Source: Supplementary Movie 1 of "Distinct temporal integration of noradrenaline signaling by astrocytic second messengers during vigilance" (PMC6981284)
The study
The authors use two-photon imaging in living mice to follow calcium and cAMP in cortical astrocytes, and test how they relate to activity of noradrenaline-releasing axons from the locus coeruleus.

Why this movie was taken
It belongs to experiments varying how long these axons are stimulated with light; here, 5 s. The mice are NAT-Cre, with ChR2-EYFP expressed in locus coeruleus noradrenergic neurons and the calcium sensor GCaMP7 in parietal cortex astrocytes (GFAP promoter; brighter when calcium rises). They are under isoflurane. Light pulses (10 Hz, 50 ms) reach the cortex through the objective; a shutter blocks detection during stimulation. Single panel, pseudocolour intensity; no colour scale is shown. The field is 400 × 400 µm according to the methods. The printed clock runs from -9 to 30 s over 40 frames, about 1 s apart; whether zero marks the start or end of stimulation is not stated.

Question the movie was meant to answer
Does the astrocyte calcium signal change with 5 s of axon stimulation, and if so when, where and in how many cells?

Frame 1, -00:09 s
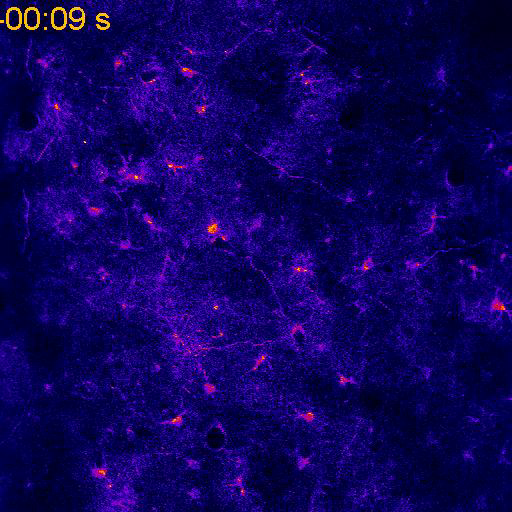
The system is a sheet of cortical astrocytes listening to noradrenaline axons that arrive from the locus coeruleus, far away in the brainstem. Each astrocyte has a small soma, a few main branches and a halo of processes too fine to resolve, and it also wraps blood vessels with endfeet. In other work, noradrenaline released from axon varicosities diffuses to astrocytic α1-adrenergic receptors, which act through Gq and IP3 to release calcium from the endoplasmic reticulum; β receptors raise cAMP, which this sensor does not report. The light will make the ChR2 axons fire directly, testing whether 5 s of their activity is enough to drive astrocyte calcium.

Before that, the astrocytes look quiet. GCaMP7 is brightest in scattered somata and short stubs of main branches, while their surrounding territories are only faintly hazy. One frame cannot separate resting calcium from uneven sensor expression, so the brighter cells are not necessarily active. Isoflurane probably helps, since it suppresses both locus coeruleus firing and astrocyte calcium signalling. The long, thin, partly beaded fibres crossing several territories are probably noradrenergic axons, seen through EYFP in the same detection band, so their brightness need not report calcium. The round dark gaps, some rimmed by signal, are probably vessels with endfeet, or unlabelled neuronal somata.

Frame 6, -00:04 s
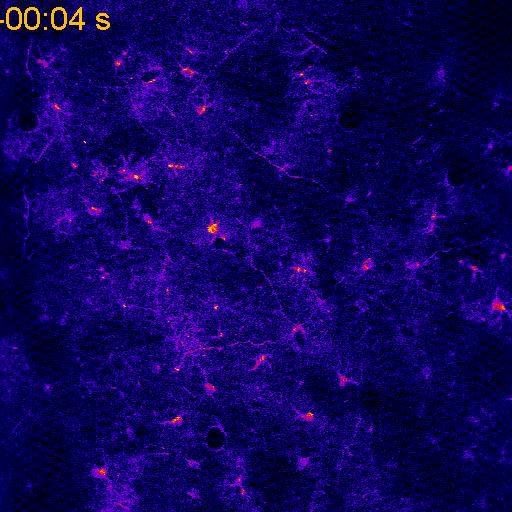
The astrocytes stay at rest over these five seconds, with no calcium rise spreading through any cell or between neighbours. The same GCaMP7-bright somata and branch stubs persist at about the same level, and the hazy territories around them only flicker. This steadiness suggests that the bright cells differ in sensor content or resting calcium and are not in the middle of a transient, although five seconds is short compared with many astrocyte events.

One pinpoint beside the bushy central territory appears at about -7 s and remains. It could be a small calcium microdomain in a process, but nearby fine fibres also change in visibility, so a slight focus shift is at least as likely.

The probable noradrenergic axons show no coordinated change. The frames alone do not show whether stimulation has begun, because zero could mark its end. If it has not, this is the baseline for judging later responses.

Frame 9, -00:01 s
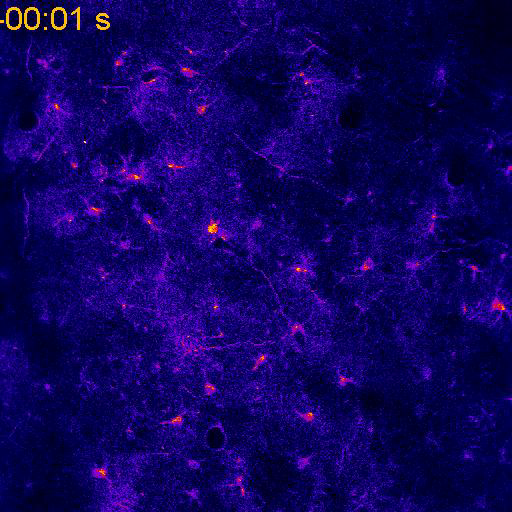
The astrocytes are still at rest one second before zero. The same GCaMP7-bright somata hold their level, including the brightest one beside the central dark gap, and no territory fills in. The network has therefore gone about eight seconds without a coordinated calcium release, which makes a useful baseline for any later rise.

The pinpoint beside the bushy territory dims by -2 s and is nearly gone at -1 s. A microdomain ending would look like this, but the tissue is probably also moving slightly through the focal plane: the dark gap by the brightest soma lengthens, probably as more of a vessel comes into view, and the thin fibre running from it looks more continuous. That fibre's change therefore need not mean the axon is active.

No frame so far is blanked or banded, as I would expect if the shutter were closing during the light pulses. Stimulation has probably not begun.

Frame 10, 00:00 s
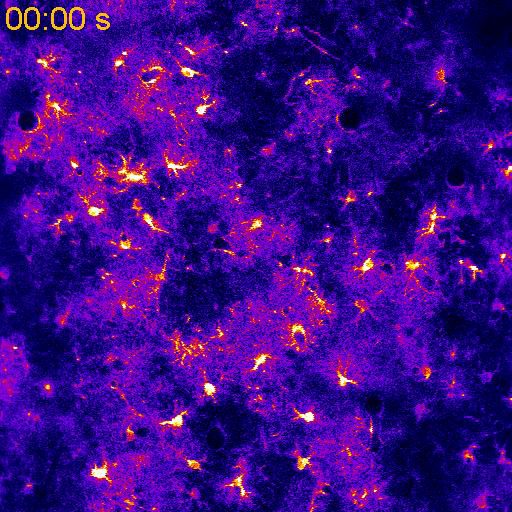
Most astrocytes have switched together into a high-calcium state. Dozens of somata brighten, including many barely visible a second earlier by the clock, along with their branches, some perivascular rims that are probably endfeet, and the fine processes filling their territories.

A minority has not joined. Several dark patches, most about 25 to 50 µm across and so up to the size of one astrocyte's territory, stay at or below their resting level. They include the territories around the central gap, at the right edge and around the lower vessel. The soma beside the central gap and the right-edge soma are clearly dimmer than at rest. Patches this discrete rule out a uniform gain in brightness or stray light, and suggest that each astrocyte decides for itself when to respond.

The probable cause is noradrenaline from the stimulated axons, acting through α1 receptors and IP3; in other work on mouse cortex, widespread astrocyte surges need both α1 receptors and the type 2 IP3 receptor (PMC4804173). The rise would be very fast for Gq signalling if only 1 s had passed; more likely zero marks the end of stimulation, with the 5 s shuttered period omitted, so onset and the early cell order went unseen.

Several axons have vanished too, even over dark patches. A small focus shift could remove thin axons, but hardly the haze of whole territories; a true calcium dip or a brief dimming of the fluorophores after the light is also possible.

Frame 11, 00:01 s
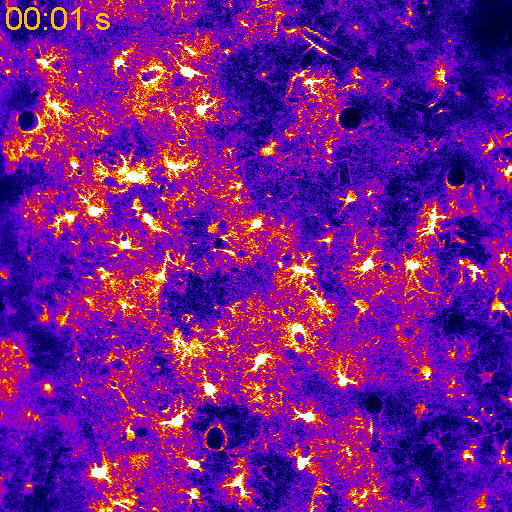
The astrocytes are still loading calcium, so the 0 s frame caught them mid-rise. In one second the field goes from about 40% to 96% of its eventual crest. Many somata now reach the top of the display, so further rises there would be hidden, while the fine processes between them fill in strongly.

The late territories have begun to join. The right-edge astrocyte, dimmer than at rest a second ago, now stands out with its branches, and the haze around the lower vessel rises with a nearly complete rim that was absent, probably its endfeet. The soma beside the central gap is only back near its resting level, and the territory just below the gap is still the least responsive. Small round gaps, probably unlabelled neuronal somata, stand out against the brighter processes around them.

The cells keep their positions, so movement explains little of this gain. There is no travelling front: the late territories are scattered among early ones. The right-hand side looks dimmer, but it was dimmer at rest as well and rises by about the same factor, roughly fourfold, as the left and centre, so it probably holds less visible sensor and need not be responding less. This fits a shared noradrenaline signal that individual astrocytes convert into IP3-driven release with their own delays.

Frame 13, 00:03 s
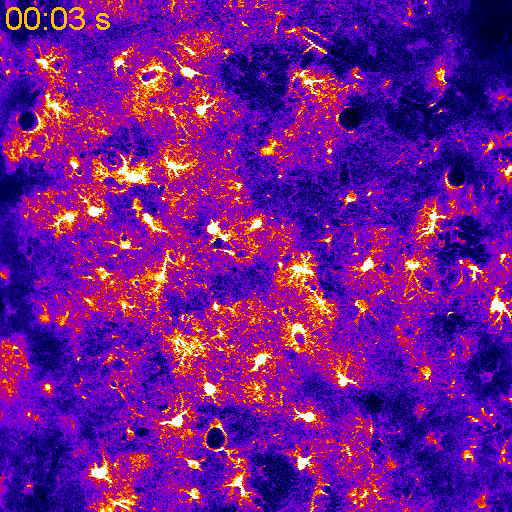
The astrocyte population has crested at about 2 s, and its cells are now diverging: calcium is falling in some territories while others still load. Between 1 and 3 s the fine processes dim over much of the upper right and lower left, although the main somata there mostly stay bright. Thin processes have a high surface-to-volume ratio, so pumps probably clear their calcium sooner, but the somata are near the top of the display and could hide an early fall.

The late responders catch up. The soma beside the central gap, which had only regained its resting level at 1 s, saturates by 2 s and sends up bright branches. The territory just below the gap is still filling at 3 s, when the field as a whole has started down. The right-edge astrocyte brightens through its soma and branches, and the rim around the lower vessel thickens to 2 s, probably as calcium rises in its endfeet.

These lags of 1 to 2 s affect soma, branches and haze of the same territory together, which favours a real delay in that cell over a focus shift. They suggest that each cell sets its own timing after a shared noradrenaline signal, through its receptors, stores or nearby axon supply.

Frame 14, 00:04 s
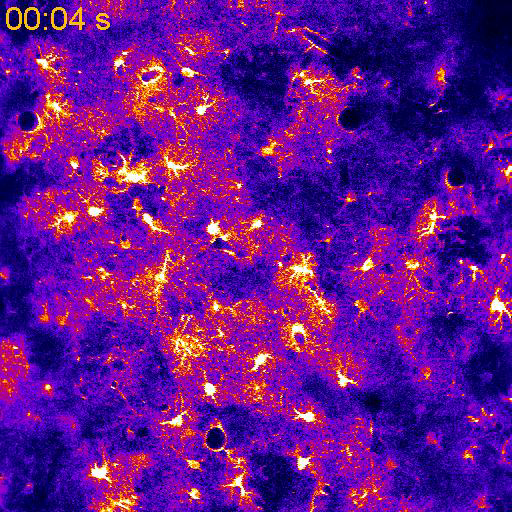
Calcium removal is now gaining on release, and the decline reaches somata as well as fine processes. In one second, the small astrocyte in the dim region below the upper-right vessel loses most of its bright soma, and two neighbours to its lower right shrink from broad bright bodies to smaller cores. The fine processes around the small astrocyte darken further. Because several somata have dropped below the top of the display, their fall is no longer hidden.

The decline is uneven. The bushy central astrocyte, the soma beside the central gap and the right-edge cell stay bright, and much of the left and centre keeps its diffuse process signal. The rim on the right-hand vessel fades a little, while the lower vessel keeps a nearly complete one. Probably SERCA and plasma-membrane pumps are overtaking falling IP3-driven release. They do so earlier on the dimmer right side, although that side rose by as large a factor as the rest, so a weak response is not the obvious reason.

Slight tissue movement may exaggerate some losses, since a few thin processes also come into view.

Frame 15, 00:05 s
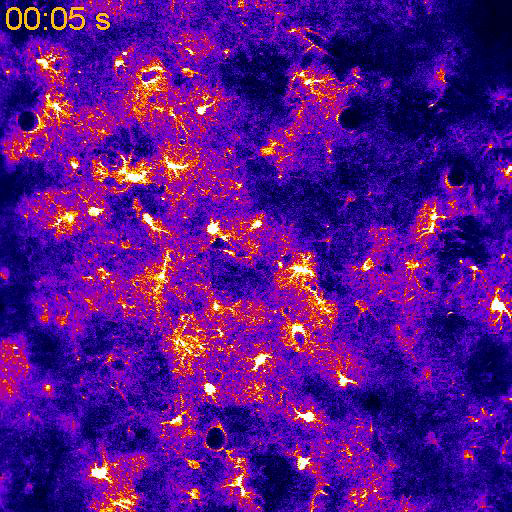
The astrocytes keep clearing calcium, and the decline follows cell territories instead of sweeping across the tissue. The small astrocyte in the dim region, already fading at 4 s, is now only a faint trace. Its two neighbours to the lower right lose more soma signal, and one now shows a bright outline around a dimmer centre, possibly the nucleus, which cytosolic sensor largely avoids. A compact soma in the upper left also drops from the top of the display, so the fall is not confined to the dim side.

The bushy central astrocyte, the soma beside the central gap and the right-edge cell still hold their calcium high, although saturation could hide a modest fall. Several bright territories also keep bright fine processes, which argues against thin processes always clearing first, as I suggested at 3 s. These long-lasting territories were already the brighter ones at rest, and they did not rise by a larger factor than the others. More sensor may therefore be part of the reason, because a calcium-binding sensor also buffers calcium and could slow its removal, or these cells may sustain IP3-driven release longer. The lower vessel's rim thins, perhaps as its endfeet recover.

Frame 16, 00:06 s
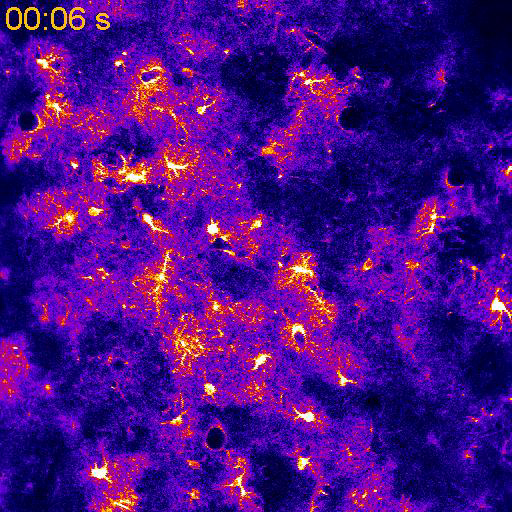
The astrocytes are still clearing calcium, and the decline now reaches the bright centre and left as well as the dim side. About half of the crest signal across the field is gone, four seconds after the peak. The haze of fine processes thins across much of the centre, and several compact somata, including one on the left and the neighbour up and to the right of the central gap, shrink or leave the top of the display. Pumps are probably outpacing release across most of the population as IP3 falls, whether because noradrenaline clears, receptors desensitise or stores run low; calcium alone cannot separate these.

Recovery is still patchy within and between cells. The astrocyte curled around a dark oval gap keeps a bright cap while its lower rim fades, so calcium may be falling at different rates within one cell, although the cap is close to saturation. Another soma, already outlined at 5 s, dims further although the haze around it largely remains, again arguing against a fixed order from processes to soma. The soma beside the central gap and the right-edge cell remain saturated.

A thin fibre near the central gap becomes clearer, probably in part because the haze that hid it is fading.

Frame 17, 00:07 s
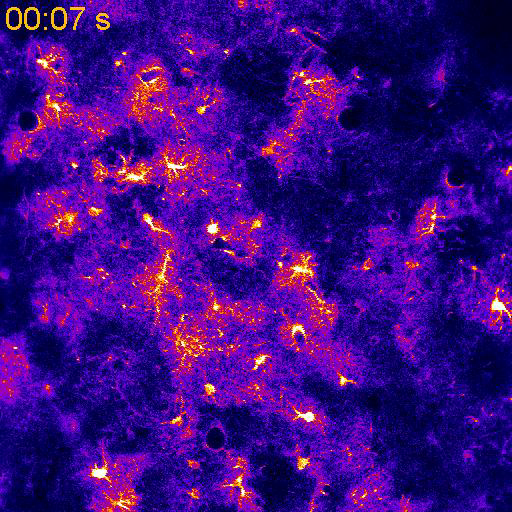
The astrocytes continue a gradual, population-wide recovery, with no new cell joining and no second rise. Calcium removal now shows clearly in the bushy central astrocyte: its upper branches dim while a bright core remains. Slight tissue movement could blur such thin branches, but it would hardly explain the broader dimming of fine processes across the centre and the right side. Several compact somata also shrink, including one near the lower edge and one in the upper left.

The soma beside the central gap, the right-edge cell and a few lower somata still saturate the display, so their decay cannot yet be timed properly. The astrocyte around the oval gap keeps its cap with little change. Its cap may simply hold more cytoplasm and sensor than its thin rim, which weakens my 6 s suggestion of different calcium kinetics within that cell.

Many territories remain well above baseline, so release probably continues at a falling rate while pumps catch up.

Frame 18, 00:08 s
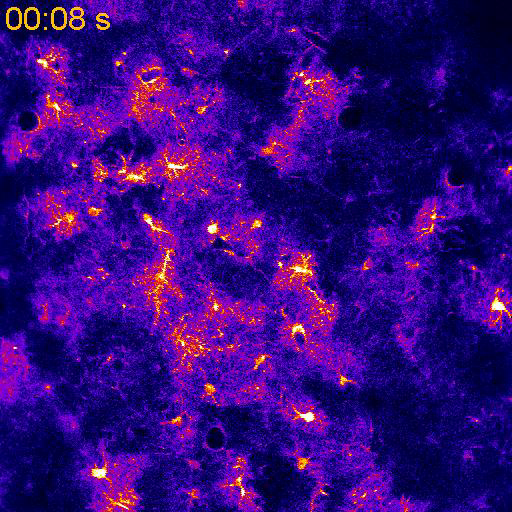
The astrocytes continue the same slow recovery, and it now shows in the cells that had held out longest. The saturated area of the soma beside the central gap shrinks by nearly half in this second, that of the lower-left soma by about a third, and that of the right-edge cell by less, so their calcium is probably falling too. Smaller cells lose more: the compact soma below and to the right of the oval-gap astrocyte drops from the top of the display, as does the elongated one to its left, and fine processes around them dim. Only the round soma near the lower edge keeps almost its full saturated size.

The rim on the right-hand vessel fades further, consistent with recovering endfeet. No cell brightens anew, so nothing suggests that calcium is being passed on to neighbours.

GCaMP sensors usually release calcium within about a second, so a decline lasting several seconds probably reflects the cells' own balance of fading IP3-driven release and pumping, not slow sensor kinetics.

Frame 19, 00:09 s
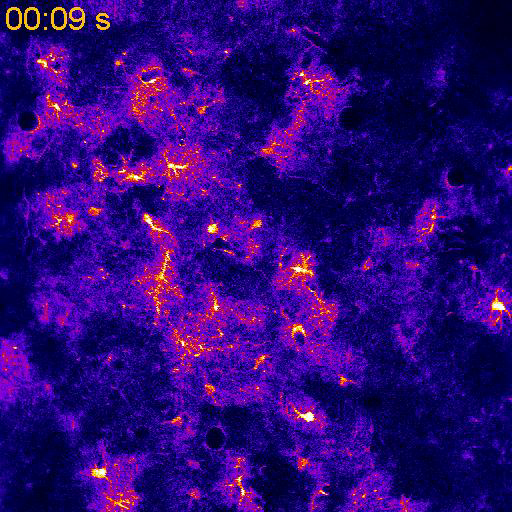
The astrocytes keep recovering at about the same slow pace, and the fall is now clear in the late-holding cells. The soma beside the central gap drops mostly out of saturation, the lower-left soma's bright core shrinks again, and the right-edge cell keeps only about half of its earlier saturated area, so all three are losing calcium together although they joined the rise at different times. The cap of the oval-gap astrocyte dims too, so that cell is losing calcium in its thicker part as well, consistent with the cap simply holding more sensor. The round soma near the lower edge is the slowest, with its core just beginning to shrink and its branches thinning.

Fine processes fade modestly in several territories, and the lower vessel's rim weakens, probably as its endfeet recover. One thin vertical process above a central soma becomes clearer, but with its surroundings dimming, unmasking or slight tissue movement explains this better than a new calcium event.

About a quarter of the crest signal remains, so the response to 5 s of stimulation clearly takes more than nine seconds on the clock to clear.

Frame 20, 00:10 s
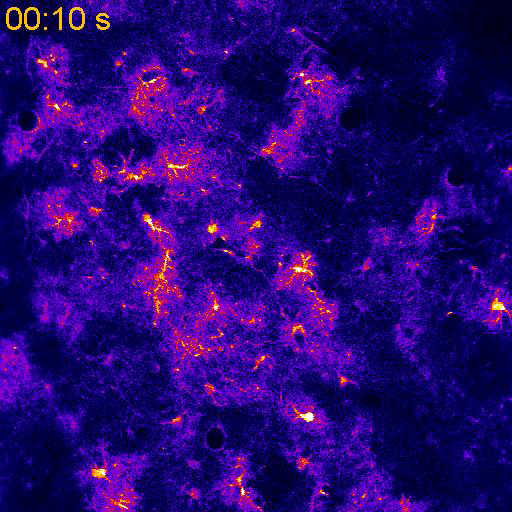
The astrocytes keep clearing calcium, and the right-edge cell, which has been losing its saturated core for several seconds, now drops mostly below the top of the display. The soma beside the central gap and the lower-left soma lose more of their bright cores, the oval-gap astrocyte's cap falls sharply, and fine processes thin across the lower centre. The round soma near the lower edge still has the largest saturated core, but it too is shrinking and its branches thin, so even the slowest cell is recovering. No territory refills, which fits fading IP3-driven release being overtaken by pumps. About a fifth of the crest signal remains.

Several thin fibres, probably noradrenergic axons, become clearer near the top, at the left edge and beyond the central gap. The haze that covered them is fading, which would unmask them even if they did not change, so they need not be active. A slight return of the original focal plane may add to this, but the decline keeps the pace of earlier frames and is probably mostly calcium.

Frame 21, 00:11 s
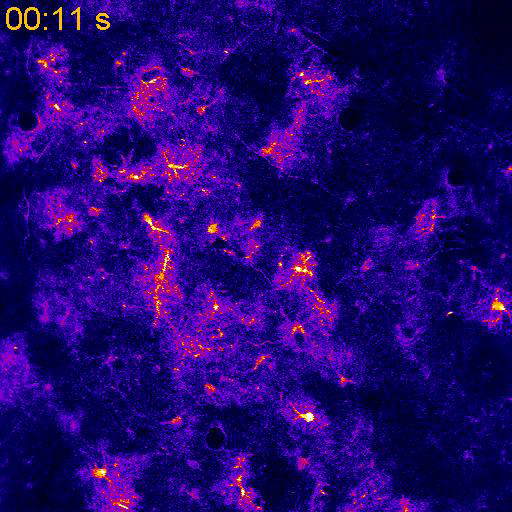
The astrocytes are still recovering, but one second now changes them only a little. The soma beside the central gap and its neighbour up and to the right dim modestly, as does the right-edge cell, and fine processes thin in parts of the centre and left. The long branches of the left-centre astrocyte and many other main branches remain bright although they too are slowly falling, and the round soma near the lower edge keeps a shrinking saturated core, about half its size at the crest. This is the slow tail of the response, with pumps probably only slightly ahead of residual IP3-driven release, though larger sensor content could also keep thick branches bright.

The thin continuation of the fibre below the central gap and a wavy fibre in the lower centre are traceable, probably because the haze around them keeps fading. The pinpoint beside the bushy astrocyte also stands out, but it has been bright for several seconds while its surroundings dimmed, so it is not a new calcium event.

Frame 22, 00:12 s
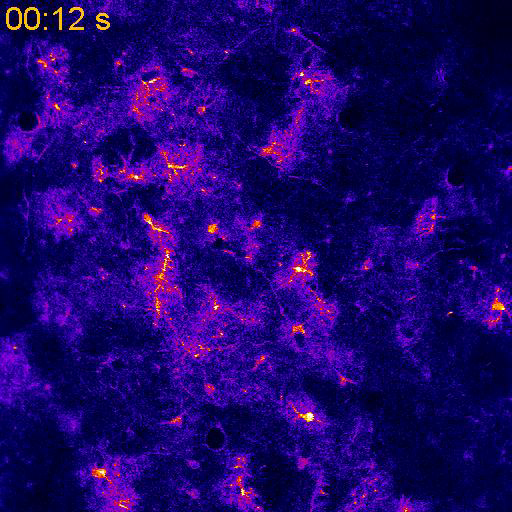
The astrocytes stay in the slow tail of recovery, with calcium falling a little further and no cell starting a new rise. The round soma near the lower edge, the slowest cell to recover, loses about half of its remaining saturated core in this second. In the lower centre, the fine processes and small branch fragments of one broad territory thin out while its main bright points remain. The long branches of the left-centre astrocyte and the core of the bushy astrocyte also dim modestly. Pumping probably still slightly exceeds residual release in all of these cells, and only about an eighth of the crest signal is left.

The pinpoint beside the bushy astrocyte disappears abruptly after staying steadily bright for several seconds. Such an all-or-none loss, matching its behaviour at baseline, fits a small structure moving in and out of focus at least as well as a local calcium event.

Probable axons are traceable in the upper centre, on the right and below the central gap, as the haze that masked them fades, which need not mean that they are active.

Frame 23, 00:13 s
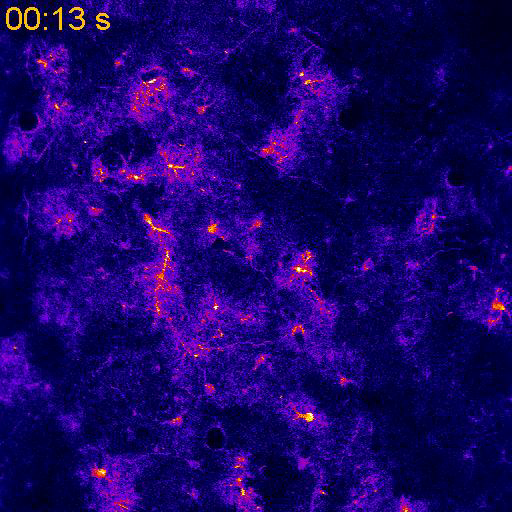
The astrocytes remain in the slow tail of recovery, with calcium still edging down and no territory refilling. The soma beside the central gap, a late responder, has now fallen back to about its resting brightness, so its whole response lasted little more than ten seconds on the clock. The oval-gap astrocyte loses much of its remaining cap, leaving a thin arch along the edge of the gap. The long branches of the left-centre astrocyte, the lower-left soma and the bushy astrocyte's core continue their gradual decline, and the round soma near the lower edge keeps only a small saturated core. Pumps therefore probably still run slightly ahead of residual release in these slower cells, while others have finished. Less than a tenth of the crest signal remains across the field.

The wavy fibre in the lower centre and the fibre below the central gap remain traceable as in the last two seconds. Their visibility varies a little, as slight tissue movement with breathing might cause, but not enough to question the steady fall of the somata.

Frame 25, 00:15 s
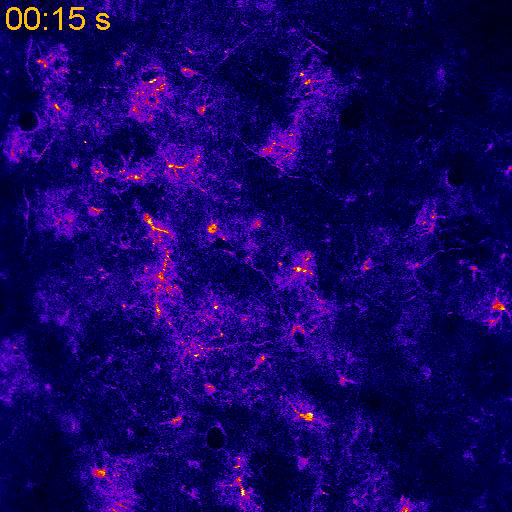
The astrocytes are still clearing calcium slowly. The round soma near the lower edge, the slowest to recover, now drops almost completely below the top of the display and keeps falling. The left-centre astrocyte's lower branch weakens, chiefly in the second of these two seconds, while its upper, forked part falls more slowly. A neighbour to its left loses bright points and keeps mainly a diffuse haze, and the upper branches of the bushy astrocyte dim again. Pumps probably still exceed residual release in these cells, with none restarting.

The soma beside the central gap barely changes because it is already back at about its resting level, so it no longer tells us about clearance. The oval-gap astrocyte's cap also comes close to its resting brightness, and the ring-like cell on the dim side nearly disappears into the background. Recovery over the field is smooth, with about 5% of the crest signal left.

Probable axons sharpen at the top and on the right as the haze fades. A slight return of the original focus may contribute, but nothing changes abruptly enough to suggest a sudden shift.

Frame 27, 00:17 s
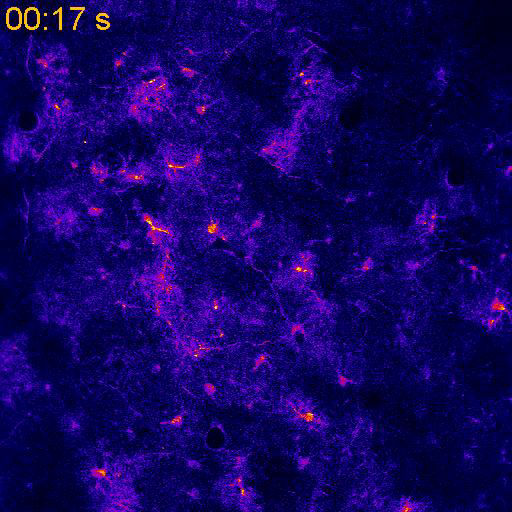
The astrocytes are still slowly clearing calcium, and the loss now shows mainly in main branches and fine processes. The left-centre astrocyte's lower branch fades in both seconds from a bright chain to faint fragments, while its upper fork holds. The dense territory in the upper centre likewise loses its bright points step by step but keeps a haze, and the bushy astrocyte's upper branches thin again around a steadier core. The round soma near the lower edge dims further. No cell restarts, so pumps probably still slightly outpace residual release in these last territories.

The soma beside the central gap is steady at its resting level and the right-edge soma is settling close to its own, so recovery is uneven: some cells have finished while the left-centre and upper-centre territories are still above rest.

The fibre below the central gap, probably an axon, becomes traceable almost to the oval-gap astrocyte, and the wavy fibre beneath it can now be followed nearly as far. Both probably emerge as the haze around them fades. Slight focus drift may also exaggerate the branch losses, because thin branches leave focus more easily than somata.

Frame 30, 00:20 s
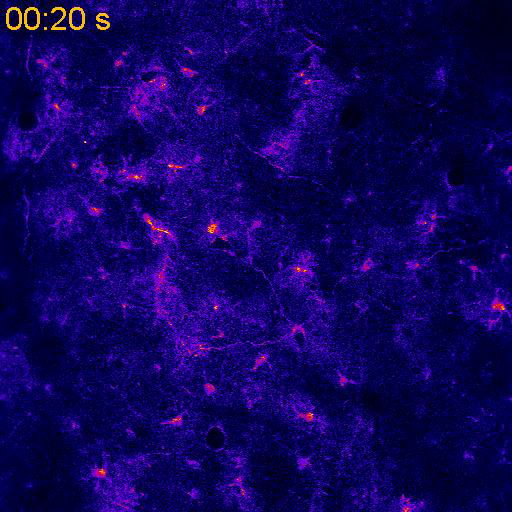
The astrocytes are still clearing calcium in a few last territories, while the field as a whole is back at its resting level by 20 s. The loss now reaches the upper fork of the left-centre astrocyte, which had held through 17 s: its bright core thins by 19 s and stays thinner at 20 s, while its lower branch fades from separate bright points to a diffuse streak. The curved cell above it loses the bright end of its right branch step by step, together with its surrounding haze, and keeps a short bright stub. The right-edge cell's soma has settled near rest, but its lower branches are still above it and keep fading, so here the branches recover after the soma. Pumps are probably still slightly ahead of residual IP3-driven release in these places, and no territory refills.

The soma beside the central gap stays at its resting level; its remaining brightness is what it showed before stimulation.

Dark gaps change outline a little, so slight focus drift may exaggerate thin-branch losses, but the stepwise dimming of haze over several territories supports real recovery.

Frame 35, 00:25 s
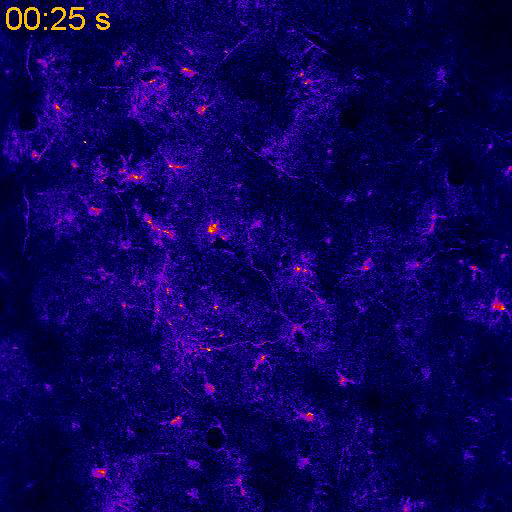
The astrocytes are near the end of their recovery: the slow loss of calcium continues mainly in fine processes, while most somata now hold steady. The left-centre astrocyte's lower branch fades to a diffuse streak by 22 s, and its upper fork breaks from a continuous core into separate points. The haze of the upper-centre territory and the bushy astrocyte's surroundings also thin gradually. The soma beside the central gap and the right-edge cell keep roughly their 20 s level, so their remaining brightness probably reflects resting calcium and sensor content more than the response.

Small bright points appear beside the fading lower branch at 23 s and persist, and a spot lights up near the left edge at 25 s. These could be local calcium microdomains, but thin fibres come into view nearby and the oval-gap astrocyte changes outline, so a focus shift is at least as likely. None spreads through a territory, so the population has not restarted.

